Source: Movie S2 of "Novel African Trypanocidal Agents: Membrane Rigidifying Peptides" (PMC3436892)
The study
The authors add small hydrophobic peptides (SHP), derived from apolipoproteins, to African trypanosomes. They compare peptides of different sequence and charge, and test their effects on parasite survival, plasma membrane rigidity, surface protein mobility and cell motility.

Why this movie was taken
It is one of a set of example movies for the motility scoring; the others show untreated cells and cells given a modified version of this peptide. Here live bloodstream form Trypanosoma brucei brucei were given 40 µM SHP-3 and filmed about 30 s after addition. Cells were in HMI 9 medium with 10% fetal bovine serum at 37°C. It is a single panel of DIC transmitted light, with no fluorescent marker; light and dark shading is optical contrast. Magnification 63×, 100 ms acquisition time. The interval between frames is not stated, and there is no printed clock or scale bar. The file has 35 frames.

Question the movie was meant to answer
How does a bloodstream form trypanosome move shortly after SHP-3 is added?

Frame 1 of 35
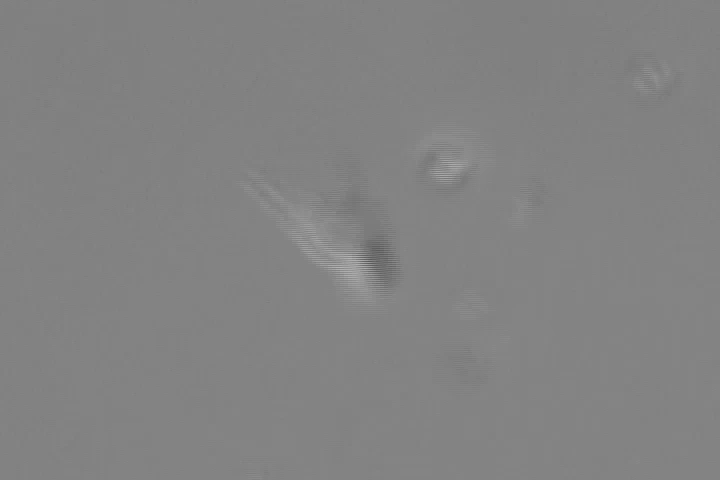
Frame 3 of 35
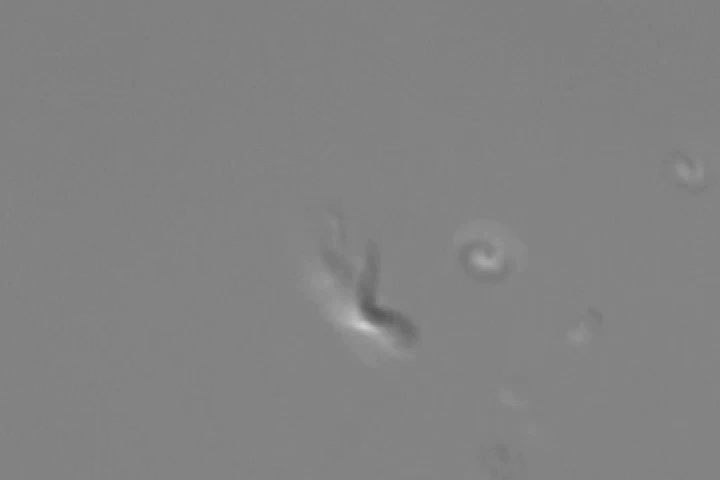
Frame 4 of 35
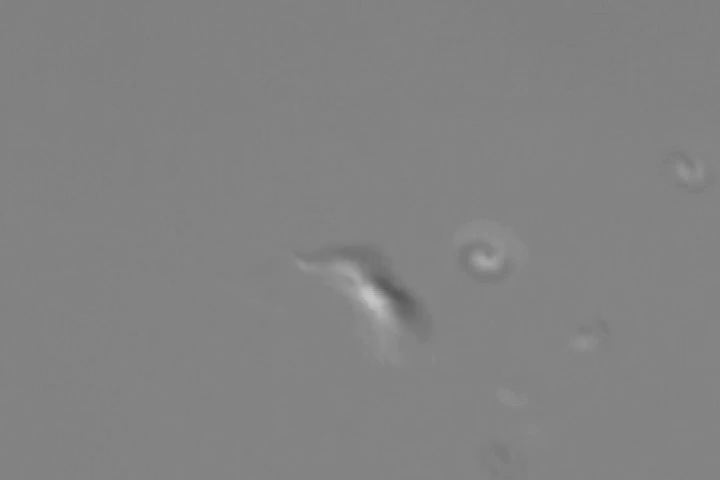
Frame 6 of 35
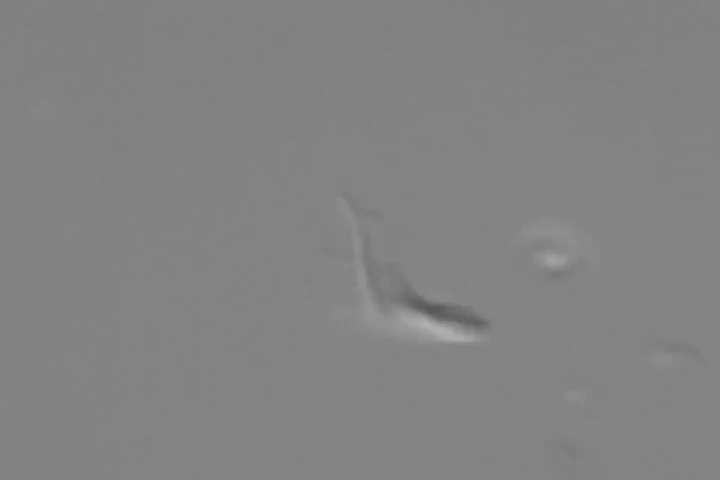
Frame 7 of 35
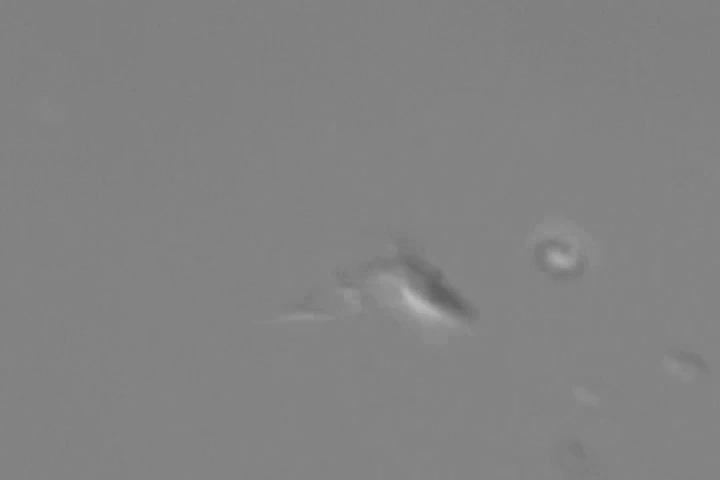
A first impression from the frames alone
One small object travels steadily through an otherwise rigid array of particles. The ring particle, the faint particles below it and the far upper one keep nearly constant spacing, as do later particles on the slender side. One small, sometimes elongated object does not. By eye it moves in one consistent direction, away from and to the side of the ring particle, by nearly one body length between frames 1 and 15. The notes mention only a single opposite shift and treat the array as a check on flow. Inference: particles this rigid may be stuck to the glass, so they correct for stage movement but do not report the fluid. The lone object may be the only free tracer, carried by a slow current, sinking or at another depth. It could also move by itself. Its direction is mostly sideways and partly opposite to the parasite's advance, so a shared uniform current would not produce that advance. Such a current would still bias its measured path and speed.

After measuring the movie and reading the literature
One loose speck drifts past particles stuck down
In one movie of a peptide-treated parasite, a single small elongated speck slides steadily while the four neighbouring particles tracked against a ring-shaped one keep their places, most simply because it is loose debris in a slow current, although a drifting or swimming bacterium cannot be ruled out.

The test that would settle the cause, a second free tracer, is missing: one object moves in this movie, so a current cannot be separated from self-motion.

What is seen is clear. With the ring-shaped particle as origin, four of four other particles tracked keep their spacing to about one pixel, one of them over only three frames. While the stage is still the ring steps less than 0.1 pixel, whereas a free micrometre-sized particle should jitter by a few pixels at an assumed parasite length of 25 um. They are probably stuck to glass. The faintest drifts 1.7 px over six steps, which may be compression noise.

The lone object travels right and down at about 11 px per frame with path efficiency 0.96, including stage-still frames. Its visible edge keeps a similar velocity until about frame 15. The total is about three quarters of a parasite length. The velocity is not perfectly uniform: frames 7-9 show less sideways motion.

Its identity is less clear. I first read a 75-degree turn and broadside travel. Correcting for DIC shading leaves a turn of 25-35 degrees from frame 5 to 10, and in frames 8-10 the object lies only 16-24 degrees from its path. That counts against my debris reading and makes a bacterium more plausible than I first judged. On the other side, the axis is 41-57 degrees off the path in frames 5-6, and the course does not turn with the object. I put loose debris or an immotile cell in a weak current at about 65% and a moving bacterium at about 22%.

Flow from the flagellum is unlikely, because speed does not fall while distance grows from about 160 to 277 px. Sinking shows no defocus trend, and Brownian motion alone is too crooked.

One of three other movies, S3, has a similar mobile particle, over five frames and in another direction; its array is not shown to be fully rigid. Untreated S1 cannot be tested, and S4 shows none noticed. Nothing links the motion to SHP-3.

The practical point is inferred. Stuck particles correct for the stage, not the fluid. A uniform current like the object's motion would oppose the parasite's advance and push it sideways by about 130 px; it moved about 16 px the other way. The paper scored motility by eye and reports no speeds or flow check. PMC3499580 is the nearest paper opened; it describes particles pushed by the parasite. What remains is one ordinary, real drifting speck.

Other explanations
1. Self-moving bacterium (about 22%). For: elongated, perhaps two-lobed, nearly straight course, alone, and close to its path axis in frames 8-10. Against: in frames 5-6 the axis is 41-57 degrees off the path under all three shear assumptions, and the course does not follow the turn. 
2. Flow made by the parasite (about 6%). For: flagella displace beads (PMC3499580). Against: no fall in speed as distance nearly doubles. 
3. Sinking (about 3%). Cannot alone give sideways travel; no defocus trend. 
4. Brownian motion alone (about 2%). Calculated rms for 1-3 um is 0.2-0.36 um per axis per 0.1 s and 0.9-1.6 um per 2 s; if 200 px is about 25 um (assumed), the net path is about 18 um. The interval is unstated, so a longer one would weaken this, but not the straightness. 
5. Stage, parallax or codec artefact (about 2%). It moves in frames where the ring does not.

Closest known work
Nearest opened: PMC3499580 (by keyword): beads and blood cells displaced by T. brucei. Same: particles beside a bloodstream trypanosome. Differs: displacement by the parasite, not steady travel far from it. 
PMC4180810 (by keyword): imposed flow aligns trapped trypanosomes. Differs: deliberate flow. 
PMC4752354 (by keyword): wet-film motility of several trypanosomes; no returned passage concerned background drift. 
PMC7987620 (by keyword): crowded thin layers; flagella can drive fluid. 
Left as new: only this single instance. Drift of loose debris in a wet mount is established general knowledge; I did not find a paper on it for this preparation.

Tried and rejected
First brightened view saturated. Two tracking scripts stopped partway; missing parts redone in checks. Withdrawn after a check: a 75-degree turn in one sense and mostly broadside travel, both from an axis confounded by DIC shading; shear-corrected axes support only 25-35 degrees from frame 5 to 10. The 9-to-10 match (7.3,1.8) px disagrees with its neighbours and touches the frame edge. S3's upper-left particle moves from -310 to -324 px in x over frames 5-19; part may be edge clipping, so S3's array is not shown to be fully rigid. S3's right-hand particle appears to shift about 15 px when the parasite reaches it, but their outlines overlap. S4 spot centroids include noise and possible parasite overlap.

